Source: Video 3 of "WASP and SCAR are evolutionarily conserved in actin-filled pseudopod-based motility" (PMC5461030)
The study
The authors compare genomes across eukaryotes for two activators of the Arp2/3 complex, WASP and SCAR/WAVE, and test how these relate to cell shape and movement, in human neutrophil-like HL-60 cells and in the chytrid fungus Batrachochytrium dendrobatidis (Bd).

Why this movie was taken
It belongs to the Bd part. Bd zoospores are small (3–5 µm) flagellated swimming cells without a cell wall; some cells in this set have a flagellum and some do not. No genetic change, drug or fluorescent marker is mentioned for this movie. The grey relief images appear to be differential interference contrast. Cells were probably freshly released zoospores held on concanavalin A-coated glass, as in the matching figure. Three panels: one above, two below; panels go black when their clip ends, and the lower right runs longest. Printed clock 00:00 to 06:39, probably min:s (unit not stated). Scale bars 5 µm.

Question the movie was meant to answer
Does the outline of attached zoospores change over time, and if so, where, how fast and in what form?

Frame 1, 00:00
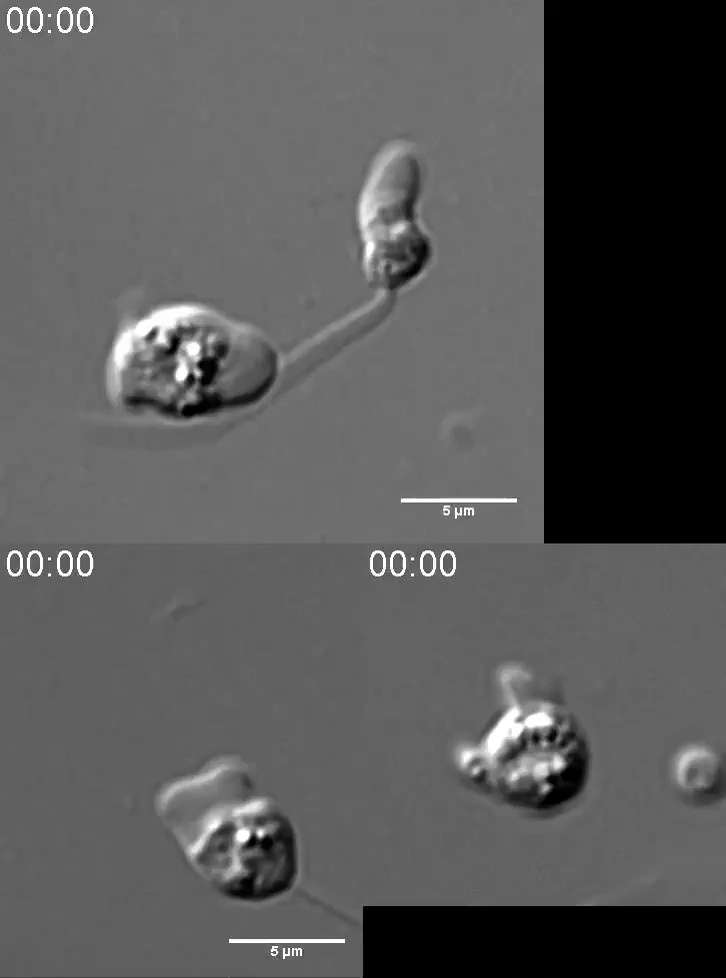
Chytrid zoospores are the dispersal stage of Bd: each normally swims with one posterior flagellum until it settles, loses or retracts the flagellum, and builds a wall. Before then only the plasma membrane and the actin cortex beneath it hold the cell's shape, so local force can push the surface outward. In other crawling cells, WASP and SCAR activate Arp2/3 to nucleate branched actin that drives such pseudopods; pressure-driven blebs, where membrane lifts off the cortex, are the main alternative. The movie tests whether these attached cells remodel their outline, and how fast.

The cells already look polarized. In the lower left cell, a smooth, two-lobed protrusion extends from the granular body, roughly opposite a thin flagellum. The smaller upper cell has a similar smooth, finger-like extension opposite a tail-like process, probably its flagellum, which runs past its larger neighbour; that neighbour bears a blunt, clear lobe and, on the opposite side, a fainter one that is out of focus and so probably raised off the glass. The granules, probably lipid globules and other organelles, stay out of these lobes, as expected if a dense actin network excludes them, though a fresh bleb would also look clear. The lower right cell is rounder, with a knobby projection and a narrow, out-of-focus one, and no obvious flagellum. A single frame cannot show whether any protrusion is growing, retracting or static.

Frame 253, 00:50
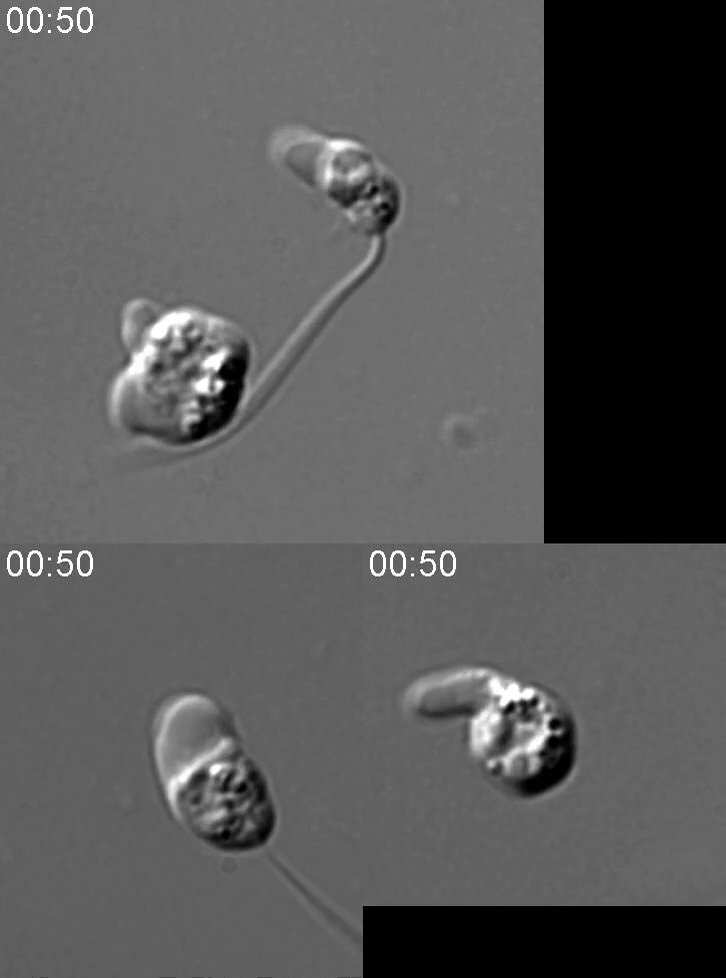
The zoospores are actively remodelling their surface, replacing protrusions within tens of seconds. The larger upper cell fills its clear lobe with granules by about 00:33. Before that lobe is gone, at about 00:25, a new clear bulge appears next to it, and by 00:50 this front has moved along the lower margin to the opposite side. The small raised lobe there was present from the start and sharpens meanwhile, so old and new sites overlap and the protrusive site is not fixed. The round cell withdraws its knob while the narrow projection becomes a bent finger almost 4 µm long. The lower left cell merges two lobes into one, narrows it, then broadens it into a dome, always away from the flagellum. That flagellum sweeps into a loop at 00:25 and again at 00:46, so it remains mobile while the front reshapes. In the small upper cell the finger bends sideways and granules enter its base.

Persistent, slender, reshaping fingers probably reflect local actin assembly and disassembly; in another chytrid, Spizellomyces, polymerized actin is concentrated in the leading pseudopods (PMC7213984). Blebs usually inflate faster and rounder, but the dome's sharp border with the granular body could be left-behind cortex, so pressure may contribute. Two flagellated bodies shift roughly 2 µm toward their protrusions; crawling and loose pivoting cannot yet be separated.

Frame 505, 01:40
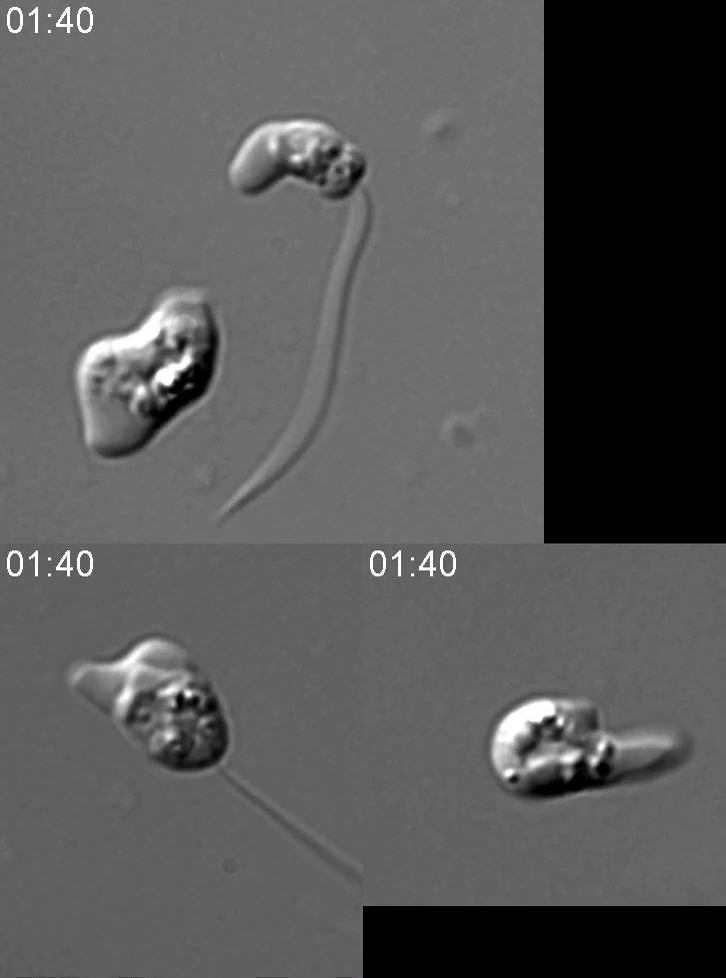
The round cell reverses its polarity: from about 00:59 it raises a bump opposite its long finger, and over the next 40 s the new protrusion extends into a tapered finger while the old one shrinks away. Both coexist at first, so the sites probably compete for a limited pool of actin, activators or membrane, although pressure redistribution could couple them too.

The larger upper cell keeps two sites, and both move. Its smaller lobe flattens from 00:59 and its clear rim slides over the cell to the far end by about 01:14, while its neighbour enlarges and then turns back along the edge. By 01:32 granular cytoplasm has moved into this second lobe, leaving clear tips at both ends by 01:40. The protrusion thus becomes part of the cell body, probably as its actin network loosens and contraction or pressure drives cytoplasm forward.

The lower left cell draws its dome into a side-pointing finger. A flagellated swimmer, smooth and rounded, bumps its flank at 01:28 and leaves by 01:32; from about 01:34 the cell raises a second lobe on the side away from the contact, so a mechanical trigger is possible but untested. Its body and flagellar base advance about 4 µm, one body width, past stationary debris, and mostly before the bump. Such movement argues against simple pivoting and favours crawling, though flagellar pushing is not excluded. The small upper cell likewise advances about 2 µm behind its finger, trailing its flagellum.

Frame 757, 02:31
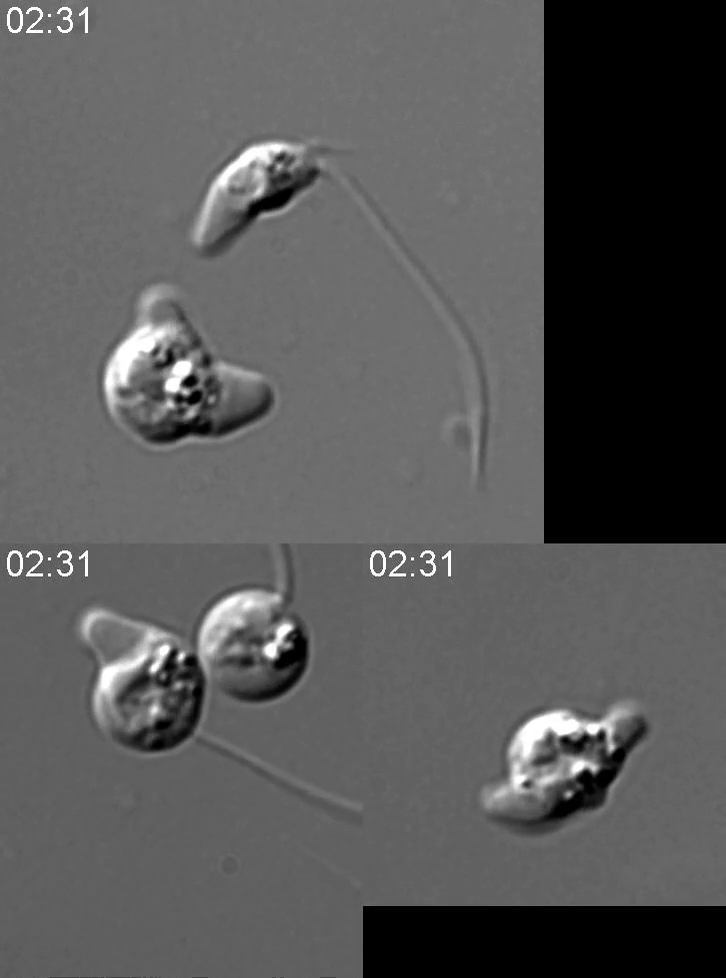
Another swimming zoospore joins the lower left cell and acts as a natural comparison: it drifts in at about 01:47, settles against the crawler by 01:52 and stays spherical to 02:31, although its flagellum and granules turn. Flagellated Bd cells are therefore not always deforming, and pseudopods probably need a further cue, such as firm adhesion or time. The crawler's old finger was already shrinking before contact. It then tries several lobes, and by 02:31 keeps one that leans away from the newcomer.

In the larger upper cell, the lower lobe continues around the edge, passing a quarter turn or more in about 35 s, roughly 3° per second, then lengthens into a cone. The opposite lobe stays put, so the whole cell is not rotating. Actin probably assembles along one flank of the lobe while disassembling along the other, though circling blebs do this too. Both lobes persist for half a minute, weakening my strict-competition idea. Its small neighbour advances another 2–3 µm behind its finger with the flagellum trailing; from about 02:20 a short thin thread, separate from the flagellum, trails from its rear, possibly membrane drawn out as the cell moves.

The lower right cell reverses again, raising a new lobe opposite its shortening finger roughly a minute after its first switch.

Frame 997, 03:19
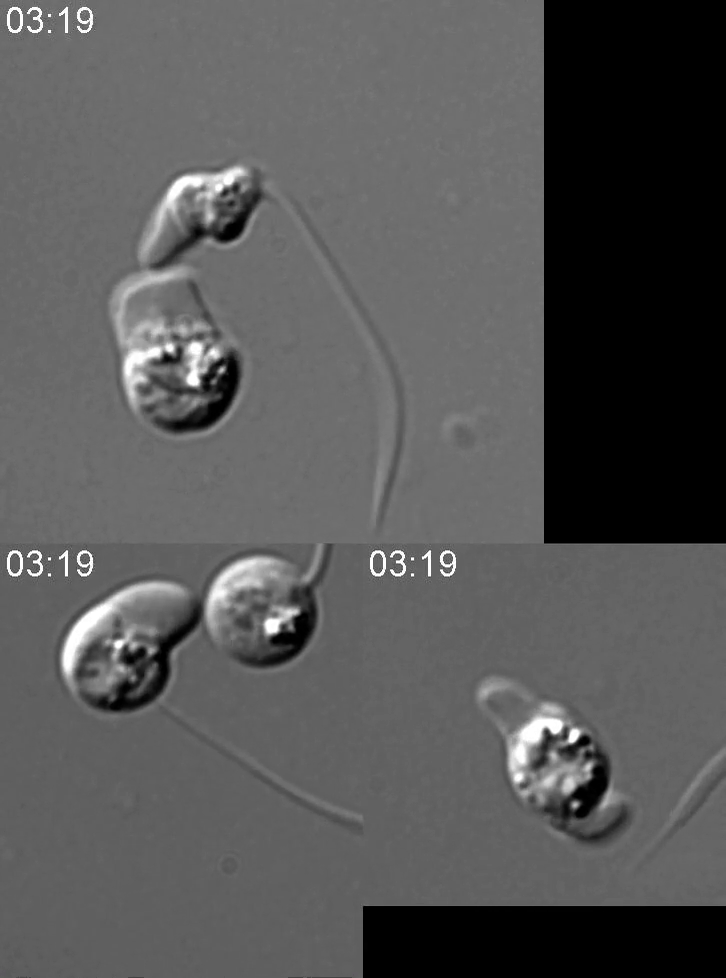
The zoospores keep moving established protrusive zones around the cell edge. In the lower left crawler, the lobe broadens into a dome facing away from the round newcomer, then travels along the margin opposite the flagellum until, by 03:19, it points back at that cell. This takes about 40 s, while the flagellar base keeps its orientation, so the lobe migrates rather than the whole cell turning. Probably new actin assembles on the leading flank as the trailing flank disassembles; a circling bleb remains possible. The newcomer stays spherical, and a gap opens between the two bodies from about 02:39.

In the larger upper cell, the side lobe flattens, moves back toward its partner and merges with it by about 03:15 into one broad, clear front, so two sites can fuse rather than one winning. Its small neighbour advances about 2–3 µm behind its swinging finger, trailing its flagellum, which supports crawling. From about 03:17 the finger's tip meets the fused front, and neither has visibly withdrawn by 03:19.

The lower right cell replaces its axis with a new one. Bumps appear on one flank at about 02:38 and on the opposite side by 02:44, beside shrinking old ones. A passing flagellum, probably another zoospore's, reaches the first lobe only at about 02:53, so contact is an unlikely trigger. The lobe then slides along the flank as the flagellum crosses it, so contact may have helped to bend it.

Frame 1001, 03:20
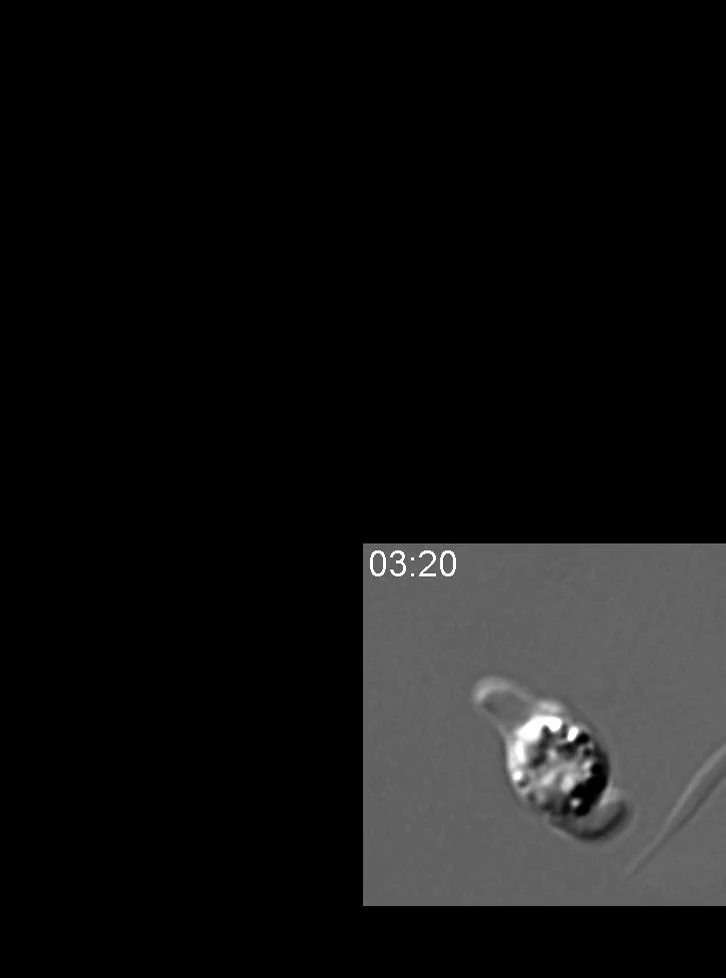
The lower right zoospore holds its two-ended shape over this single second. Its clear finger and the crescent-shaped lobe at the opposite end both persist, and granules stay out of both. Any shift of the fingertip is too small to count as growth. That fits the earlier pace, in which protrusions took tens of seconds to form or move. A rapidly inflating bleb might have shown some swelling even in one second, so neither protrusion seems to be in that phase now, but an actin-filled pseudopod and a stalled or slowly retracting bleb would look equally steady.

The neighbouring flagellum still lies just beyond the crescent lobe, with no clear response from the cell.

The other two clips have ended, which says nothing about those cells' fate. From here the evidence comes from one cell without an obvious flagellum, so it can test whether its switching continues, but not whether flagellated cells keep crawling.

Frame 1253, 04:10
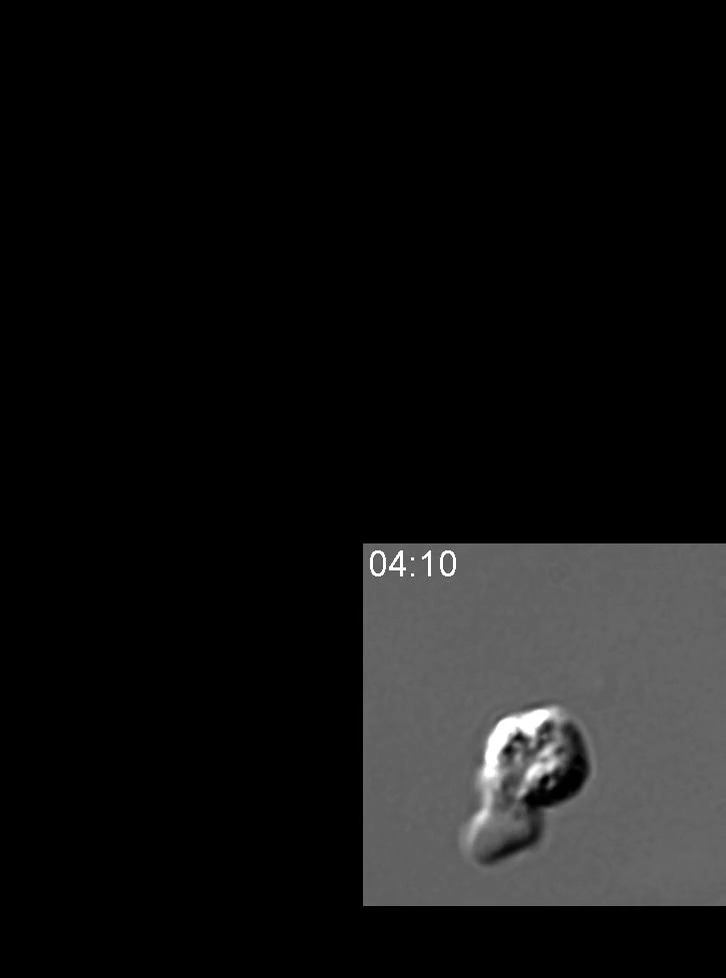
The zoospore trades its two-ended shape for a single front, and that front travels around the cell. By 03:28 the clear finger has widened into a wedge, and by 03:36 into a smooth dome. By 03:45 the dome has slid about a quarter turn along the flank and narrowed into a lobe, while the opposite crescent has shrunk away. Granules near the crescent keep their place, so the whole body is not rotating.

Granular cytoplasm fills the flank the dome vacates, as expected if actin is lost on the trailing side while new actin builds on the leading side. The round, sharp-bordered dome could equally be a circling bleb. After 03:45 the lobe lengthens, and by 04:10 granules enter its neck behind a clear, foot-like tip.

The body barely advances, so remodelling need not yield travel, perhaps because the lobe grips poorly. Another cell, probably a swimmer, passes at 03:53, too late to have triggered the turn.

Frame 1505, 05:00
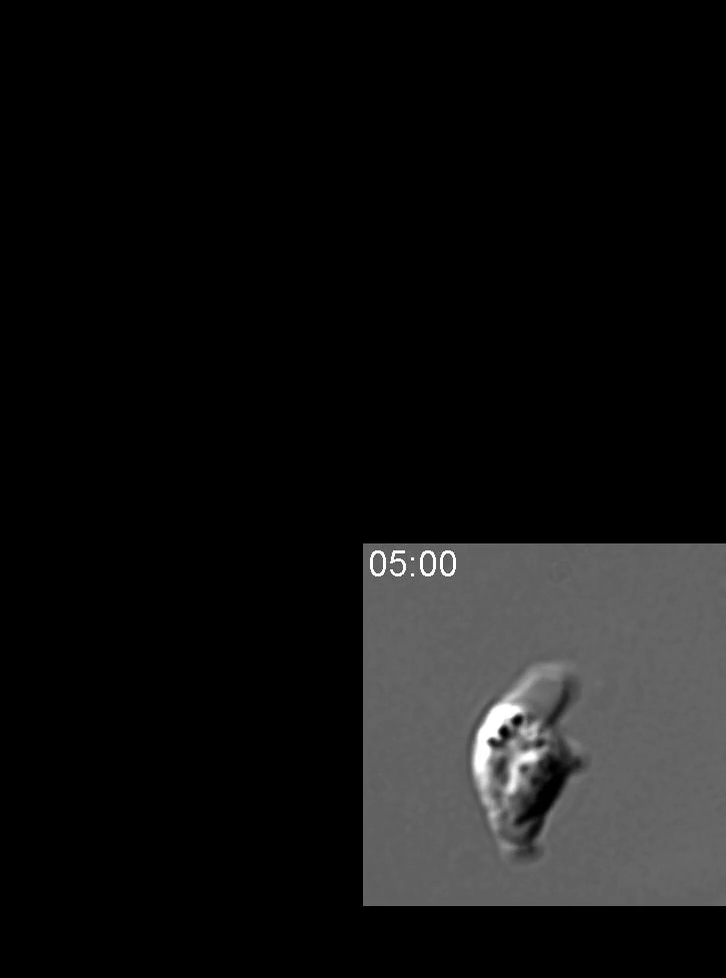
The zoospore reverses polarity again, starting the new front before the old one fails. From about 04:15–04:19 a faint bump appears on one flank while the foot-like lobe straightens and lengthens. The bump enlarges, moves toward the opposite pole by 04:35 and forms a clear dome there by 04:44, then narrows into a finger leaning further round by 05:00. It moves along the edge at about 3° per second, close to the pace of the front's previous turn. This overlap argues that loss of the old front is not needed to start a new one, though later competition remains possible.

The old lobe is absorbed rather than simply withdrawn: granules fill it from 04:35 to 04:52, leaving a tapered end. Before that, at about 04:29, a small, blurred knob pushes out roughly 1 µm beyond its tip and then shrinks by 05:00, so the failing front made one last local protrusion, perhaps a small bleb where the cortex was weakening. The lobe's actin network has probably loosened, letting cytoplasm in.

The early bump is blurred, so it probably lay off the glass; such lobes would give little traction, fitting the small net advance. Its gradual growth and reshaping favour actin assembly, but the dome's sharp base keeps a bleb possible. A small spike also appears on the other flank by 05:00.

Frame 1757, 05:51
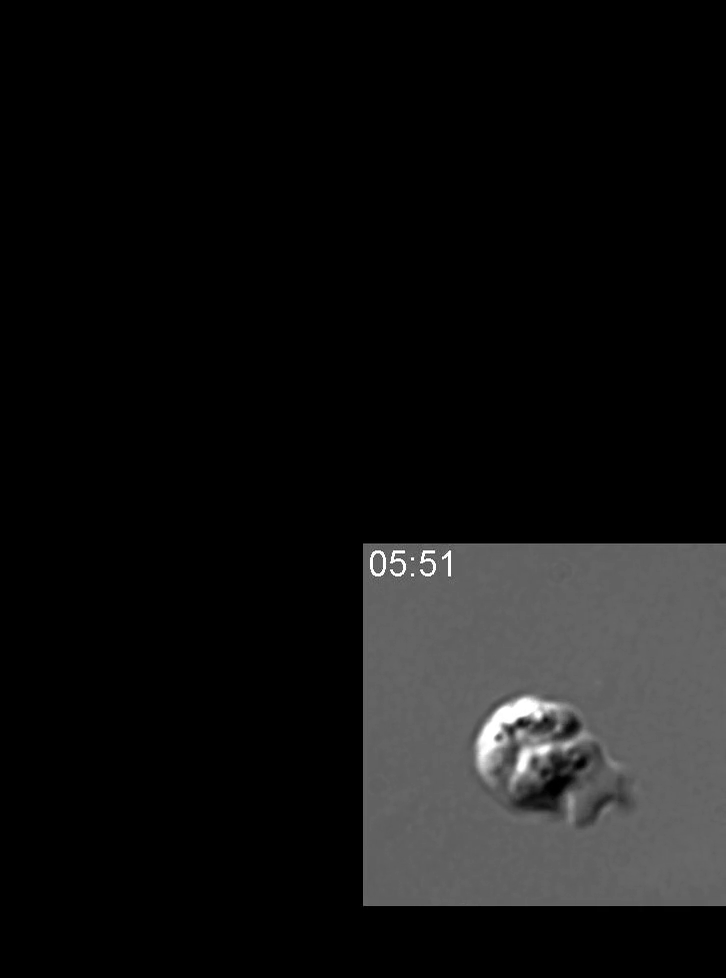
The zoospore turns its side spike into its new front while absorbing the finger that had just formed. The finger bends toward the spike by 05:08, and by 05:17 two clear lobes stand side by side. Granules then fill the former finger, leaving it as a blunt ridge separated from the new lobe by a cleft. The old tapered end draws in and the body rounds by about 05:42, probably through cortical contraction and membrane being redistributed. The opposite flank hardly moves, so this is again mostly remodelling rather than travel.

The new lobe lengthens by 05:26, swells into a narrow-necked dome by 05:34, spreads along the flank, then becomes a forked sheet by 05:51 with granules at its base. The dome looks bleb-like, but pressure alone would tend to round the edge, so the points and concave edge between them favour local actin pushing or adhesion. A bleb later reinforced by actin, or one crumpling as it retracts, remains possible.

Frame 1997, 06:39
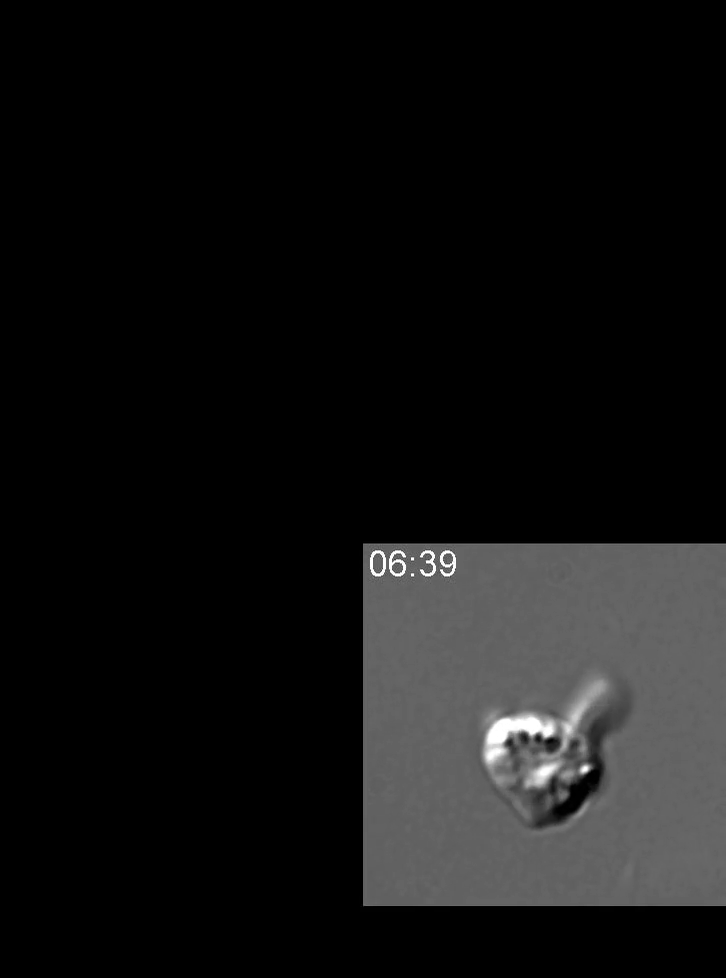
The zoospore splits its forked front into two lobes, then abandons both for a new site. By 05:59 the lower prong has rounded into a clear lobe and the other has become a small knob on a thin neck, which swells by 06:07. A blurred bump appears beside the knob by 06:15, becomes a distinct lobe by 06:23 and a long finger by 06:39. Meanwhile the knob is absorbed and the lower lobe narrows into a granule-filled point, so growth again overlaps loss.

The finger's blur suggests it rises off the glass, so adhesion is probably not needed to extend it. Its narrow shape and growth over about 20 s fit actin assembly better than a round bleb, but without an actin marker, pressure cannot be excluded; the necked knob looks bleb-like.

This cell is still switching fronts after more than six minutes with little net travel, so its pseudopods need neither a visible flagellum nor a stable polarity.

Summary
Bd zoospores have no wall, so forces at the membrane and actin cortex can reshape them directly. At 00:00 the attached cells already carry clear lobes or fingers beside granule-filled bodies. Within 50 s they replace or move some of these. The two flagellated crawlers travel: the lower left cell, with lobes mostly opposite the flagellum, advances about 6 µm by 01:40, and the small upper cell moves about 8 µm by 03:19, trailing its flagellum. The larger upper cell and the lower right cell, neither with an obvious flagellum, end within about 1 µm of where they began. A flagellated newcomer that settles beside the lower left cell stays spherical from 01:47 to 03:19.

By 03:19, lobes travel around cell edges and two fuse in the larger upper cell. The lower right cell reverses by 01:40, turns its front around the edge at 03:25–03:45, reverses again by 05:00, and extends another finger at 06:39. New protrusions often start before old ones disappear, and granules fill many failing ones. Local actin assembly and disassembly, probably assisted by contraction and pressure, would explain this cycle.

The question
Yes: the outlines of attached zoospores change throughout, and the movie answers this clearly for these few cells. Protrusions take the form of fingers, domes, cones and forked sheets, commonly growing or moving over about 15–40 s and reaching roughly 3–4 µm. The flagellated crawlers mostly protrude away from the flagellum, whereas the lower right cell uses many sites (01:40, 03:20, 05:00, 06:39).

If the clock is min:s, which the swimmers' speed supports, the lower right cell's fingers lengthen at roughly 0.06–0.1 µm/s and travelling lobes move around the edge at about 3° per second (01:17–02:10, 03:25–03:45, 04:20–05:10). That cell's projected area stays within about 7% of its median, so the growth of one lobe is roughly matched by loss elsewhere. The movie cannot show whether Arp2/3, WASP or SCAR drives these shapes, nor exclude blebbing. Bd zoospores are reported to keep internal pressure low with contractile vacuoles (PMC12818911), and Spizellomyces zoospores concentrate polymerized actin in their pseudopods (PMC7213984); both make actin-driven protrusion more likely.

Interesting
1. Protrusions travel around the edge without whole-cell rotation, at a similar pace in two cells, and the larger upper cell's lobe even turns back (about 01:13). This could be a moving wave of actin assembly or a circling bleb. I am confident of the movement, unsure of the cause. Image F-actin and membrane together, then inhibit Arp2/3 or myosin separately.

2. A flagellated newcomer stays spherical beside an active crawler (01:47–03:19). In another movie of this study, a flagellated crawler rounds up and elongates again within a few minutes, so a round cell need not be immature or unhealthy. Rounding may be a reversible state that follows lost adhesion. Confidence is low, with one cell in each. Follow single zoospores from landing on surfaces with different concanavalin A densities, with a viability dye.

3. The lower right cell forms fronts before losing old ones, including blurred, probably raised fingers (04:19, 06:39), yet barely travels, while the flagellated crawlers with one persistent front do. Weak grip, or too many competing fronts, may limit its crawling. I am confident of the overlap, moderately confident of the lifting, and speculating about the limit. Combine interference reflection microscopy of contacts with 3D imaging, on varied adhesive surfaces or under confinement.

